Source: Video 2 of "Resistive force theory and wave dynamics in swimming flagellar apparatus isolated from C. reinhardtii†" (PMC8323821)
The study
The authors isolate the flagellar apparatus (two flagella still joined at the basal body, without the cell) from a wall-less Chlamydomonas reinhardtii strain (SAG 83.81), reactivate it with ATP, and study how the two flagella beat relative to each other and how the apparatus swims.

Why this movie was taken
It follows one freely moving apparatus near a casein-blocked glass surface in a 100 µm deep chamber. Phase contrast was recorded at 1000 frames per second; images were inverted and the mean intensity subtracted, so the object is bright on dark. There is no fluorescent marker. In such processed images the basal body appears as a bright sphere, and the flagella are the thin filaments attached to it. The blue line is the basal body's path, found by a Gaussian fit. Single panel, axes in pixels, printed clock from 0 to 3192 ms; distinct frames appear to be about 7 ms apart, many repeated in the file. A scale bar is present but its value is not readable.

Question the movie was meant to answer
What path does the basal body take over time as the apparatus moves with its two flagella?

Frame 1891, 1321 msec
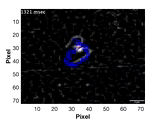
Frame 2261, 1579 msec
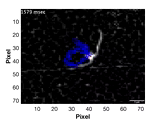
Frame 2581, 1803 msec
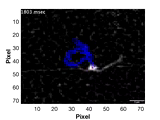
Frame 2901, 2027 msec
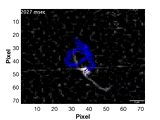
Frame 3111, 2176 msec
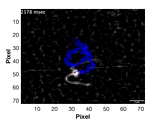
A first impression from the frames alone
The outer flagellum seems to lose a few milliseconds at some passages through step, so the slip may not be perfectly uniform. The contact sheet samples about every 90 ms, almost two outer beats, so it strobes the outer flagellum. Overall its bend moves slowly from a near-base hairpin on the first lap to a tip hook by 2828-3102 ms. This order reverses several times. A loop at 1276 ms is followed by a less advanced hairpin at 1366 ms, a hairpin at 1551 ms by a near-base bend at 1640 ms, a ring at 2004 ms by a hairpin at 2094 ms, and a distal ring at 2464 ms by a ring closer to the base at 2553 ms. My loop timings give intervals of 47-51 ms, instead of 42-45 ms, at 690-739, 915-966, 1327-1375, 1557-1605, 2007-2055 and 3041-3136 ms. Most of these lie close to a match. The setbacks near 1321, 1595, 2049 and 2508 ms are roughly one or two slip cycles (225 ms) apart. Other matches, near 1825 and 2190-2234 ms, show no such lag, and one 47 ms interval (2279-2326 ms) falls while the strokes are opposed. This could be a weak interaction through the basal link, fluid or shared base motion that perturbs phase without locking it. It would qualify my summary's claim that slip is nearly uniform. Late printed clocks step by about 5.6 ms, so quantised timing could produce part of the pattern.

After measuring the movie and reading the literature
Slower flagellum beats slower when strokes coincide
In one isolated pair of algal flagella that drift past each other without synchronising, the slower flagellum's beats were on average longer, by about 0.6 to 3.7 milliseconds, around each of 14 moments when the two strokes coincided, but whether one flagellum causes this in the other is not settled.

The two flagella of an isolated apparatus beat at different rates, so one keeps overtaking the other. The first reader thought the slower, outer flagellum loses a few milliseconds when the strokes coincide.

What remains undecided comes first. The claim needs the slow beats to follow relative phase, not a rhythm of the outer flagellum's own. Against surrogates that keep that rhythm the evidence is modest: p = 0.012 for amplitude and 0.10 for direction over the whole record, 0.12 and 0.15 in the held-out part. A constant 4.50 Hz rhythm describes the held-out part slightly better than relative phase does (R2 0.340 against 0.321). The only other apparatus measured is undecided: nothing with an even slip (0.39 ms, p 0.67), 4 of 4 slips positive with the measured slip but without a null. No flagellum with an inactive partner was measured.

What is seen is clear for this one apparatus. The authors' Video 4 draws its tracked shapes for 800 ms; they overlay the movie. There the outer beats average 44.8 ms, with a component of +2.07 ms at the matches. I then tracked the movie to 3192 ms with templates from that lap and the match axis fixed. Beats last 46.4-47.1 ms at or just after a match and 43.8-44.1 ms near antiphase. Without any fitted lag, beats near the match are longer in 14 of 14 slips, by 0.6 to 3.7 ms, or 13 of 14 when relative phase is freed of the outer flagellum's own fluctuations. The reader's contact-sheet setbacks, in contrast, are mostly strobing, since a 90 ms step averages 1.986 beats; one long beat at 2279-2326 ms lies far from a match.

The best explanation is weak coupling that perturbs phase without locking, at about 55%. Cause and route are not tested: basal link, fluid and movement of the shared base remain open, and a waveform bias of about 0.2 rad could imitate the change of timing (inference).

The paper says in words that the flagella perturb each other and plots deviations from linear phase, but Figs 1-4, 6 and S1-S5 show no beat period against relative phase. Wan and colleagues treated such coupling in whole cells. New here is only the beat-by-beat count in a drifting, cell-free pair. The ten apparatuses of Table 1, with mismatches from 1.6 to 6.9 Hz, would decide: a coupled rhythm must move with the mismatch.

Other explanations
1. The outer flagellum has its own slow rhythm near 4.5 Hz that happens to lie at the slip frequency (about 25%). For: a constant 4.50 Hz fits the held-out frames slightly better than relative phase; the spectrum-preserving and shuffled-slip nulls are not significant on held-out frames. Against: it must match the slip frequency and keep its phase to 14 slips whose periods run from 188 to 254 ms; whole-record amplitude p = 0.012.

2. Waveform change with relative phase read as timing (about 15%). A bias near 0.2 rad would be enough (arithmetic, inference). For: strongest proximally, and the sine term changes sign along the length. Against: one cosine sign in every section and segment.

3. Tracking crosstalk, blue trail, clock steps (about 5%). Against: uniform clock; Video 4 curves are free of the movie's trail; template tracker checked against them. It is a real problem for the inner flagellum after 800 ms: with weaker priors that track fails (cosine +5.5 to +6.5 ms).

4. Strobing explains much of the listed back-steps, not the measured intervals.

5. Turning of the apparatus: about 1.5 s per turn from the fitted angle, 0.63 Hz in Fig. 2; too slow for a 226 ms cycle.

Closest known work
PMC8323821 (opened; source): same apparatus, states mutual phase perturbation and uses the Adler picture, but does not resolve it by relative phase.
PMC3973360, Wan, Leptos & Goldstein 2014 (opened by passages): nearest other paper opened. Pipette-held whole cells; each flagellum's phase is perturbed by the other through a coupling function plus noise; pairs lock and slip briefly. Left as new here: a beat-by-beat count against relative phase in a cell-free, continuously drifting pair.
Not opened, abstract openings only: PMC4113993, Volvox cells of different frequency coupled by fluid; PMC7616080, ptx1 with higher frequency in antiphase than in phase, same direction as here but in synchronised mutant cells; PMC11098555, the younger flagellum sets the beat.

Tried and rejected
Simple beat permutation alone: too generous, because it destroys the outer flagellum's own slow rhythm; harder nulls added. Phase-randomised surrogates on the first lap: p 0.13 (measured relative phase) and 0.17 (linear) for the outer, 0.13 and 0.23 for the inner; they keep the peak under test, so they are conservative. My first reading of s006 as a clear negative is withdrawn: it depends on whether the slip is taken as even or measured. The fitted 0.13-cycle lag in a check is replaced by a no-lag count. Inner distal-only phase lost cycles (44.6 ms). Smoothing relative phase at 70 to 300 ms left the outer cosine at +1.11 to +1.19. Single-flagellum movies were seen, not measured.

